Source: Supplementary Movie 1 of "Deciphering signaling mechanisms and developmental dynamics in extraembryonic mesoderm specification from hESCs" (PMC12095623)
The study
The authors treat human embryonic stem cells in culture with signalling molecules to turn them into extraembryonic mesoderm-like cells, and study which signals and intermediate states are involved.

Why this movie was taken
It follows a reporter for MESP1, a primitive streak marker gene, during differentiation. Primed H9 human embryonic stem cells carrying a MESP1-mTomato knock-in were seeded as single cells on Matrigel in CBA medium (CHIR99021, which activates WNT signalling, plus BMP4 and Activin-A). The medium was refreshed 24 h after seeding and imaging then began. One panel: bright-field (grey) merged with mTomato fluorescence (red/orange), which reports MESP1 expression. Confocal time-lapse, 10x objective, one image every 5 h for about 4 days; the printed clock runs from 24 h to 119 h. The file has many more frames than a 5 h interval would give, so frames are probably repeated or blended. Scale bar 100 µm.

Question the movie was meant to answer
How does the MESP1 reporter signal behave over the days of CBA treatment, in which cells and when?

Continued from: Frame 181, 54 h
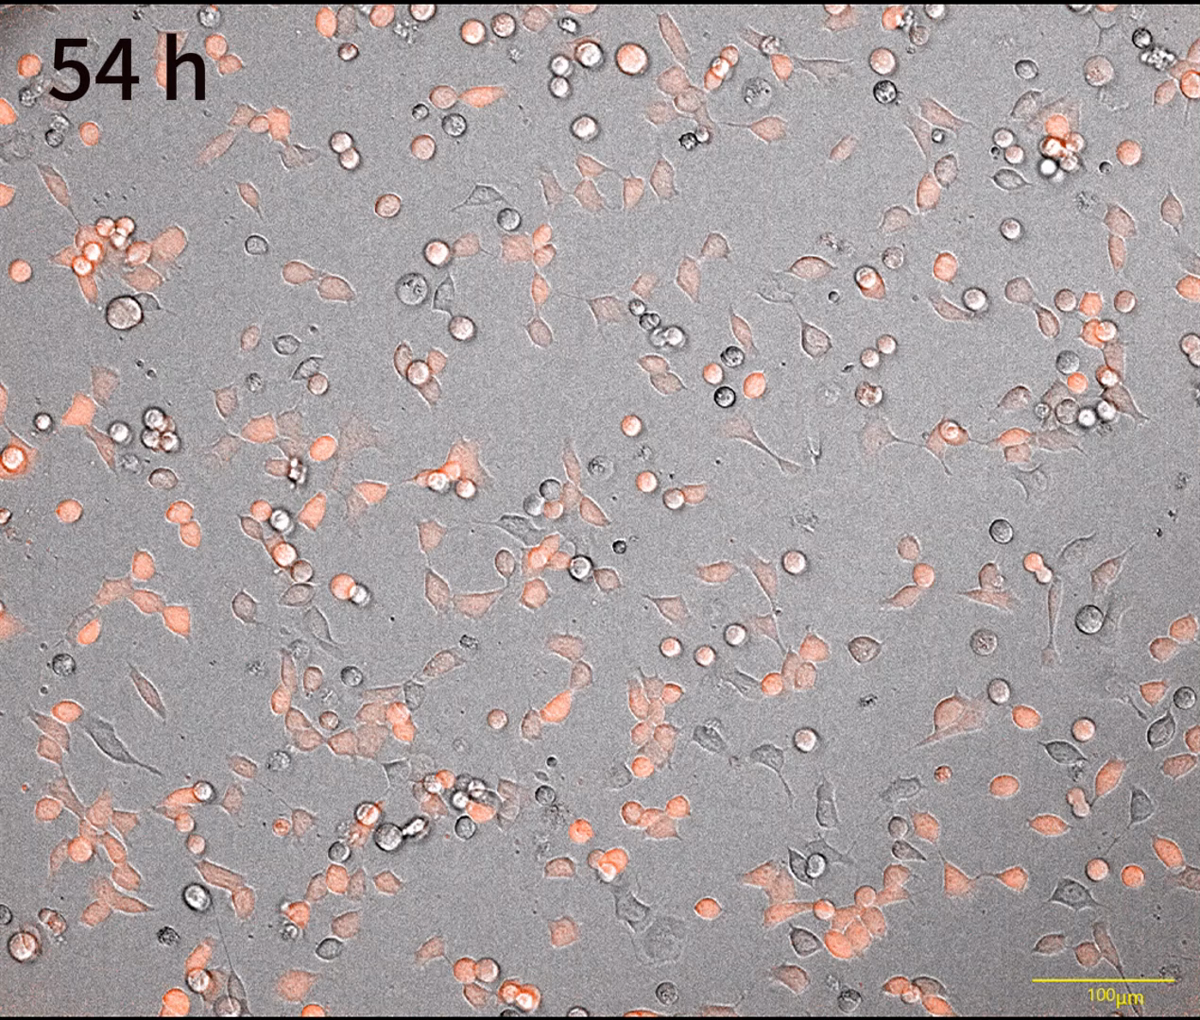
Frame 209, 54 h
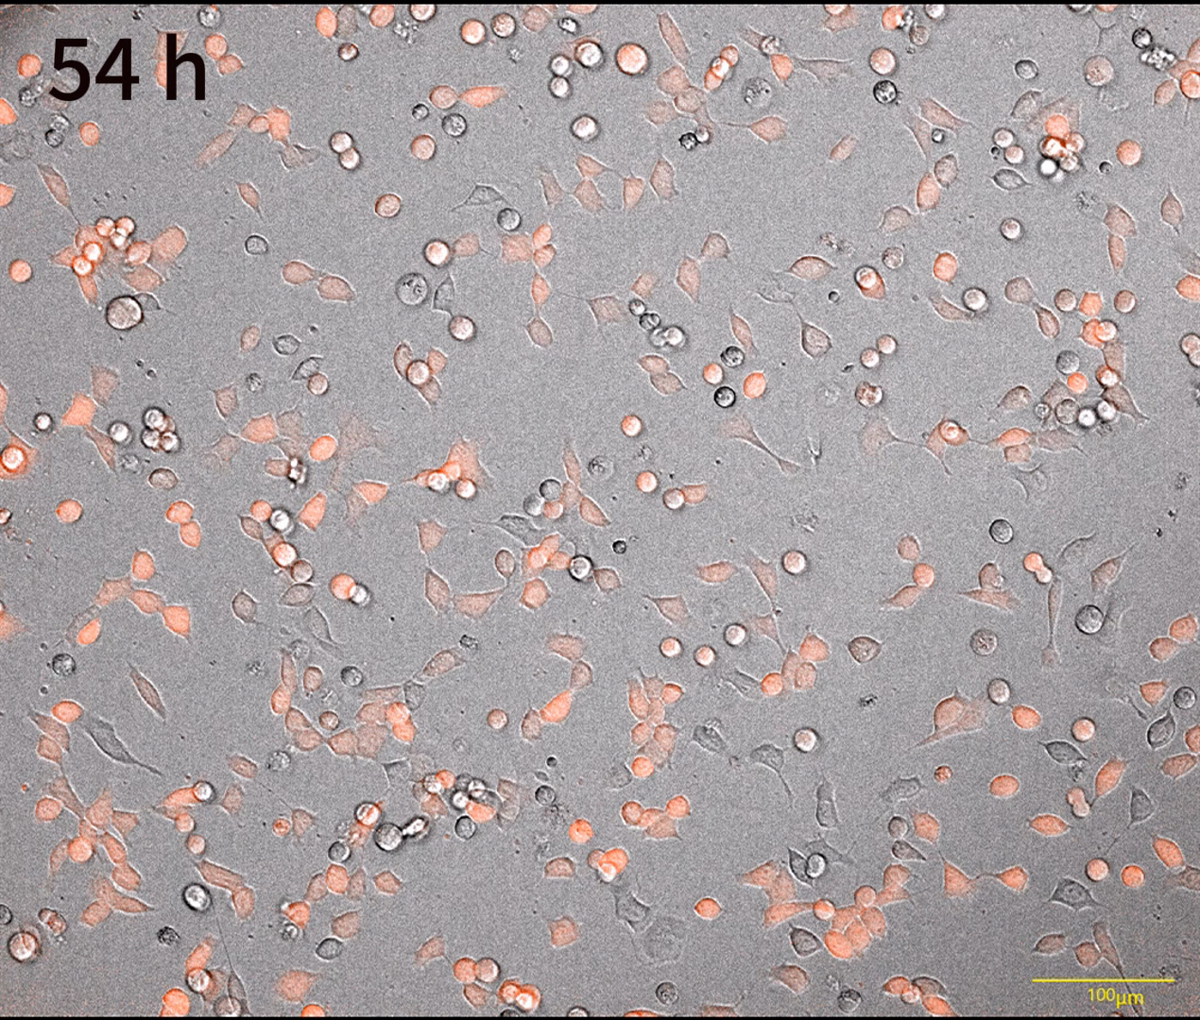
The cells have not advanced: every labelled and unlabelled cell keeps its position, outline and mTomato level, so this is the same 54 h sample held on screen and adds no evidence that MESP1 expression has levelled off.

The held sample does show that reporter state is not simply set by the immediate surroundings. Among the more dispersed cells, strongly labelled compact and spindle-shaped cells sit within a cell length or two of dark stellate ones, in the same medium and on the same Matrigel. Differences within each cell, such as its history or response threshold, therefore probably matter more than local signal supply. A few labelled round cells are pressed together in pairs, as late-dividing sisters would be, but without movement they could equally be adhering neighbours. The next sample, at 59 h, can test whether the dark cells are late responders.

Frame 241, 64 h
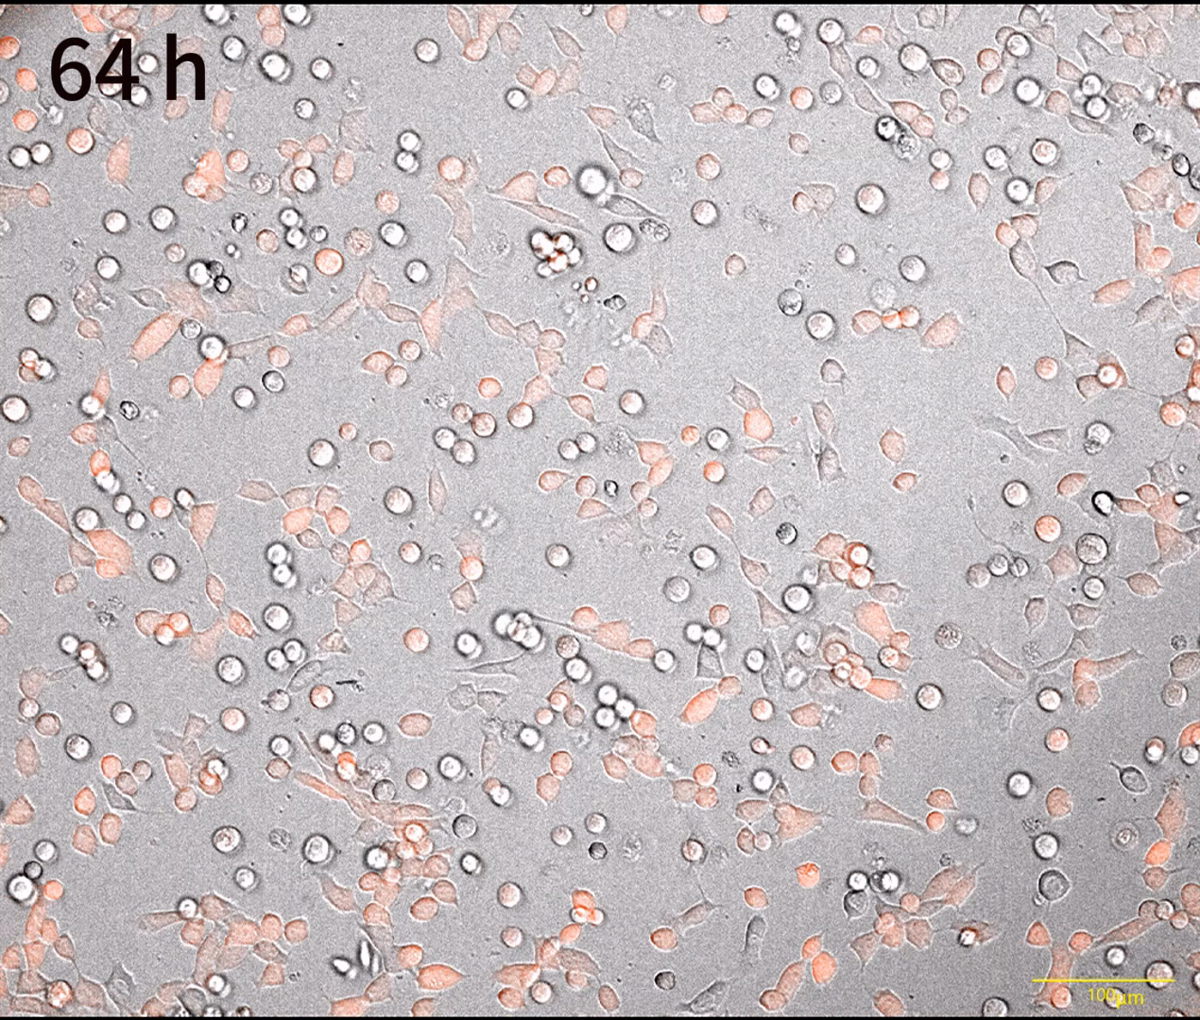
The MESP1-expressing population is still growing, while the signal per cell has levelled off. Labelled cells rise from about 250 at 54 h to 320 at 59 h and 340 at 64 h, and the typical one is only 5–10% dimmer than at 54 h. Because more cells carry nearly as much reporter, total mTomato is still increasing, so new synthesis or maturation is roughly keeping pace with dilution by division, and late responders may be adding to it. Labelled cells alone now outnumber, about twofold, the roughly 150 cells present at 24 h, so the culture has probably expanded by division, although some cells could have drifted in.

Adhesion is also changing. Smooth, bright-rimmed round cells increase from about 150 at 54 h to 230 at 59 h and 280 at 64 h, singly, in pairs and in small clumps. About three-quarters carry mTomato at 59 h and two-thirds at 64 h, although bright-field glare hides much of it in the merged view, so MESP1 expressers round up as well as dark cells. They are too numerous and persistent as a class for mitosis alone, so many have probably loosened from Matrigel; some may be dying. Attached labelled cells meanwhile form chains and elongated bundles. Because cells cannot be matched across samples, the fate of the dark stellate cells remains unresolved.

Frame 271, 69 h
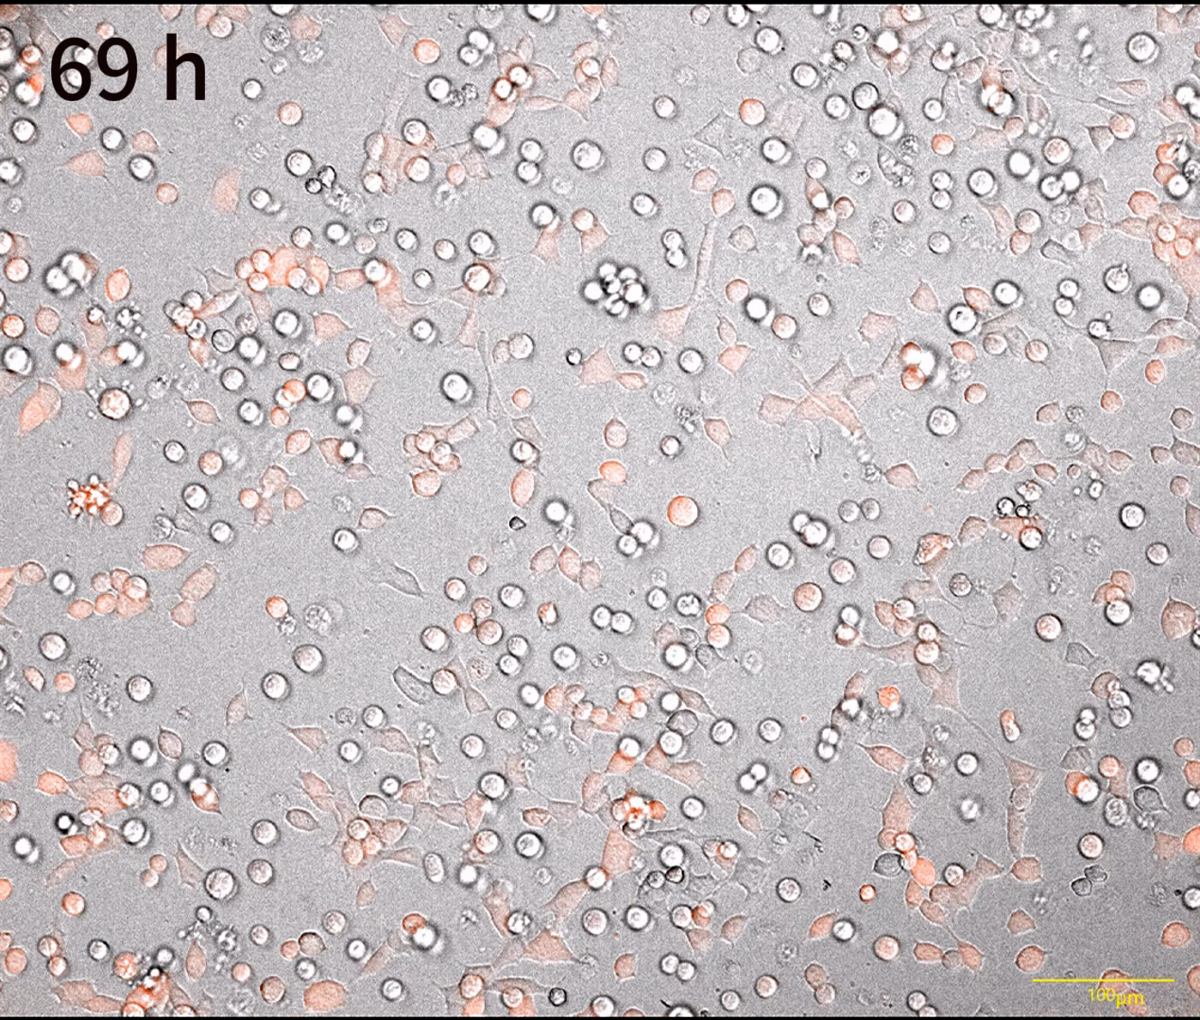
Adhesion is still being lost, and some cells that switched on MESP1 are now dying. Smooth round cells have increased again, to nearly 400, and now rival or outnumber the attached cells. More than half of them carry mTomato, much of it hidden by bright-field glare in the merged view. The most refractile are less often labelled than the others, and some are blurred or stacked, which supports the idea that they have lifted above the layer, where reporter would be missed. Even allowing for debris, round cells alone exceed twice the roughly 150 cells present at 24 h, so division has probably fed this population as well as weakened attachment to Matrigel.

Several strongly labelled cells or clumps have broken into berry-like beads, as in apoptotic blebbing; condensation probably concentrates leftover mTomato, so their brightness need not mean active MESP1.

Attached cells still form short chains and patches, and most retain mTomato. The number of labelled cells is unchanged from 64 h, but the typical one is slightly dimmer, by a little under a tenth, so the decline after the peak is probably beginning, through reduced transcription and reporter dilution or turnover.

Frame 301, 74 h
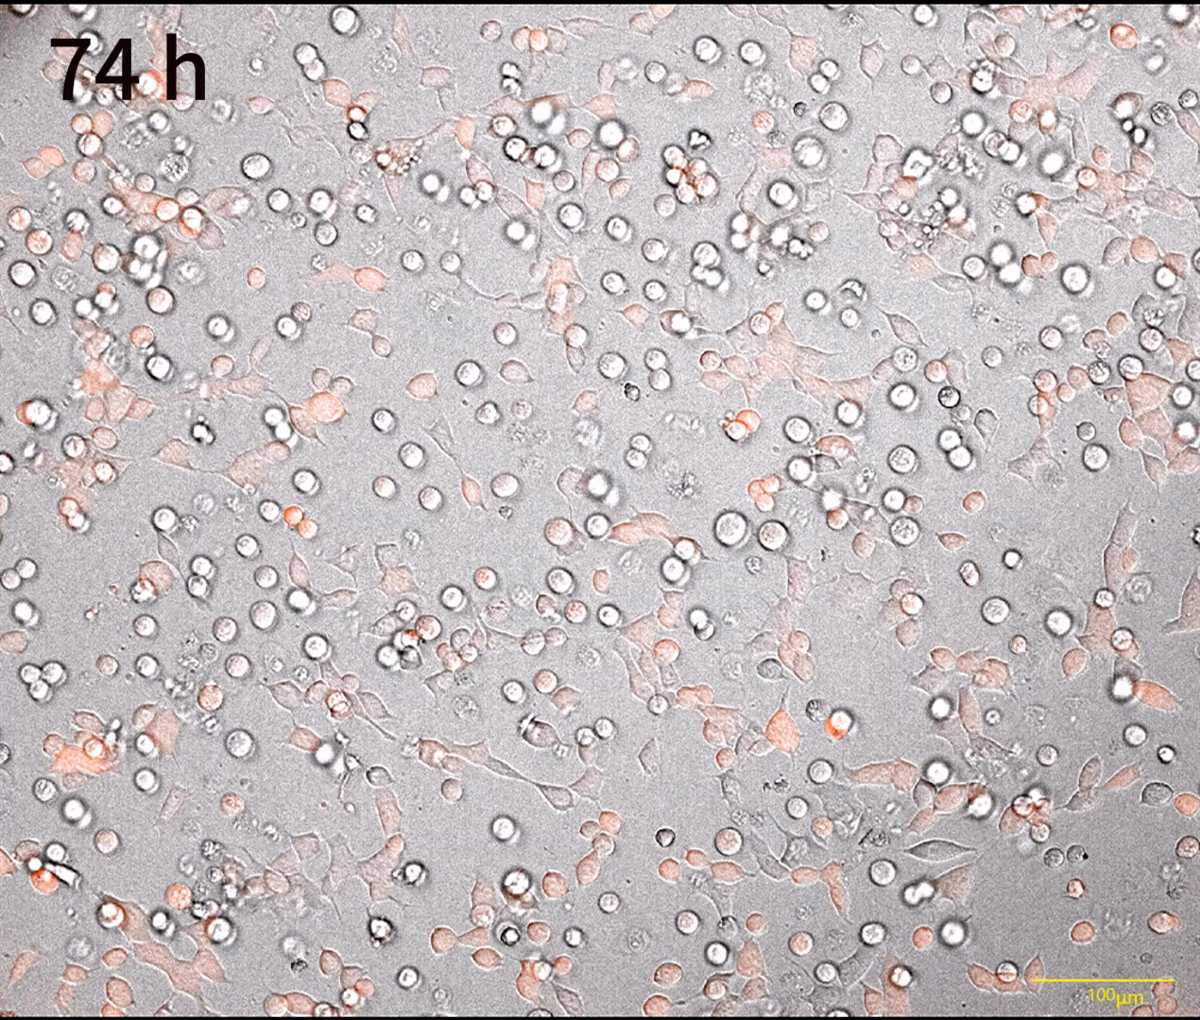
The culture now looks split into two populations: attached, mesenchyme-like cells that are keeping or extending their contacts, and rounded cells that have loosened or are dying. Rounded cells, about half of them still labelled, remain about as abundant as at 69 h, so detachment may be levelling off, or new losses may be balanced by cells breaking up or drifting away. Granular, collapsed remnants are widespread, consistent with continuing death.

Many attached cells lie flat in small patches or linked chains, some joined by long processes, so loss of adhesion is not universal. Most still carry mTomato, at a typical level about four-fifths of that at 54 h, and strongly labelled cells and beaded clumps are fewer. Waning MESP1 transcription with slow reporter dilution or turnover would fit, although thinning of spread cells would also weaken the signal. Nearly dark, well-spread spindle cells sit beside labelled ones; they may have lost the reporter or never made it. Little of the 69 h arrangement is recognisable, even among debris, so a field shift may contribute and the rearrangement cannot measure migration.

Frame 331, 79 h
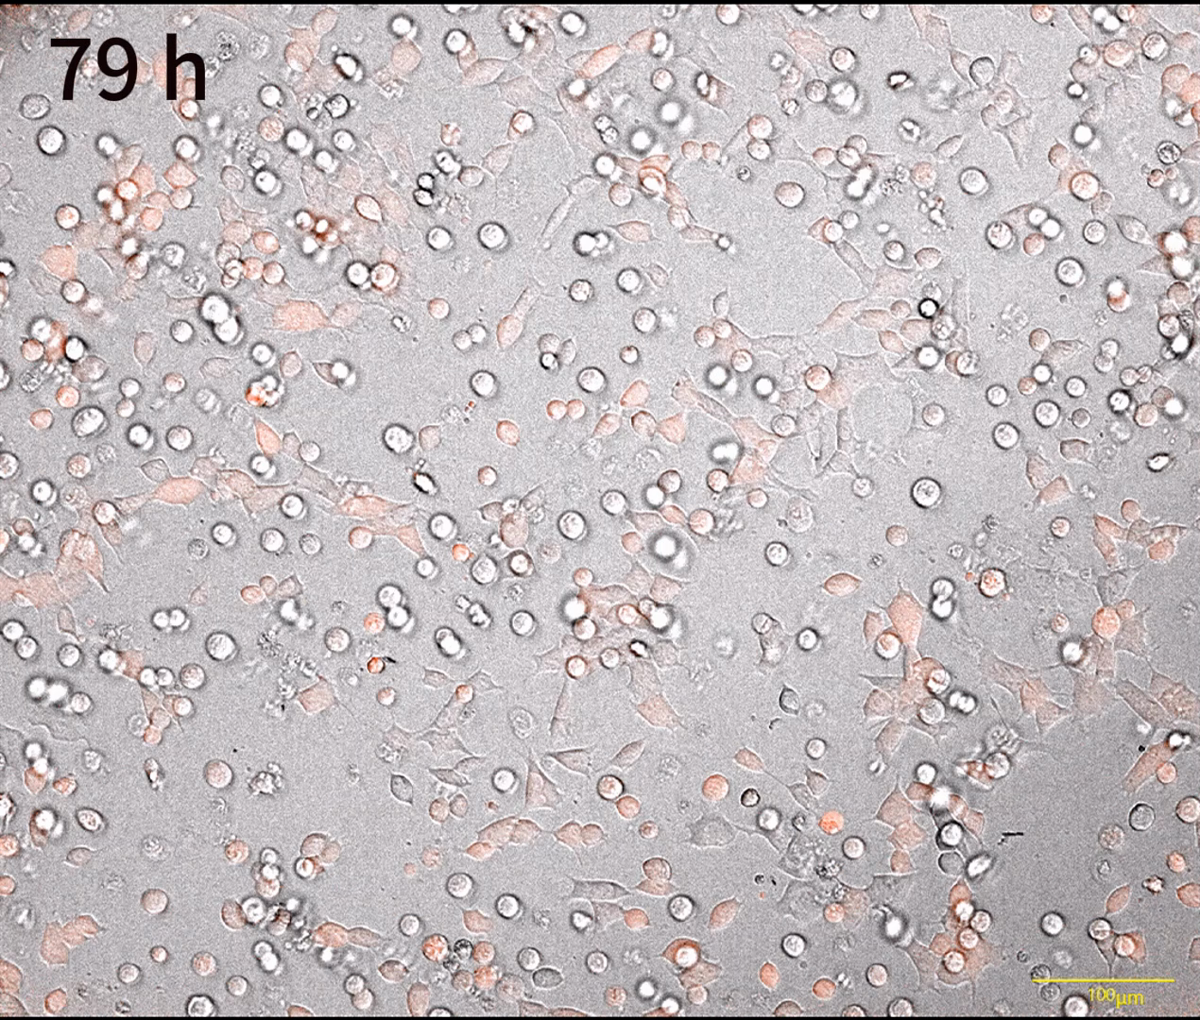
MESP1 activity is probably still winding down as attached cells settle into a flatter, mesenchyme-like form. Most attached cells retain some mTomato, but strongly labelled cells are about a third fewer than at 74 h, the typical labelled cell has fallen to about 70% of its 54 h level, and several broad, thin-edged cells in a loosely connected network are nearly dark beside faintly labelled neighbours. The bright-field background is similar, so display alone is a poor explanation, though spreading also thins the reporter along the optical axis. A cell that has left the streak-like state, one that never entered it and one that is merely thin would look alike here. A few compact cells and rounded clusters remain well labelled, so the decline is not synchronous.

Rounded cells, about half of them still labelled, are no more numerous, with granular remnants among them, so detachment and death have not visibly accelerated. Neither cells nor debris can be matched to 74 h, so a field shift may again contribute, and some of the difference could be local variation across the culture.

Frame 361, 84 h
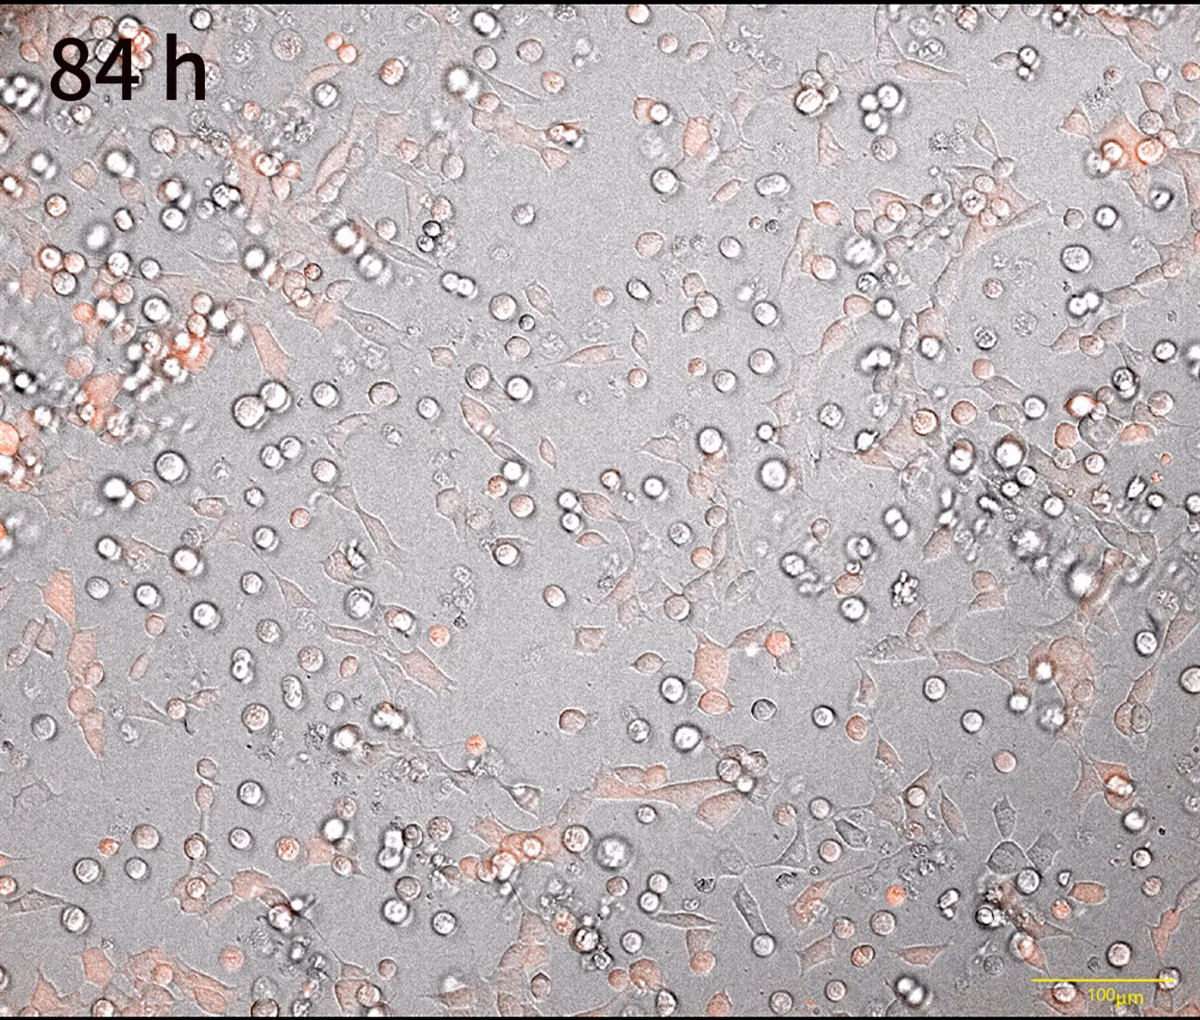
Rounded cells are now collecting into larger, layered heaps, while the attached cells between them continue as a faint, mesenchyme-like network. The biggest heap contains labelled and pale cells, with several blurred members above the focal plane; another, mostly pale and mixed with debris, lies across the culture. Loosened cells could be sticking to one another or to attached patches, or dying cells could be clumping, and stacking makes their mTomato look stronger. The heap is therefore weak evidence for renewed MESP1 expression. Because the 79 h cells cannot be matched here, the heap may also have drifted in or been brought in by a field shift.

Away from the heaps, attached cells are more often long, thin spindles, many barely labelled, though some broad cells and chains keep moderate mTomato. The typical labelled cell has dropped by about a quarter since 79 h, to roughly half its 54 h level, a clearer step than any earlier one, so reporter is now being lost faster than it is made in most cells. Round cells, a little under half of them labelled, and granular remnants remain abundant, so loss of adhesion and death persist alongside a surviving attached population.

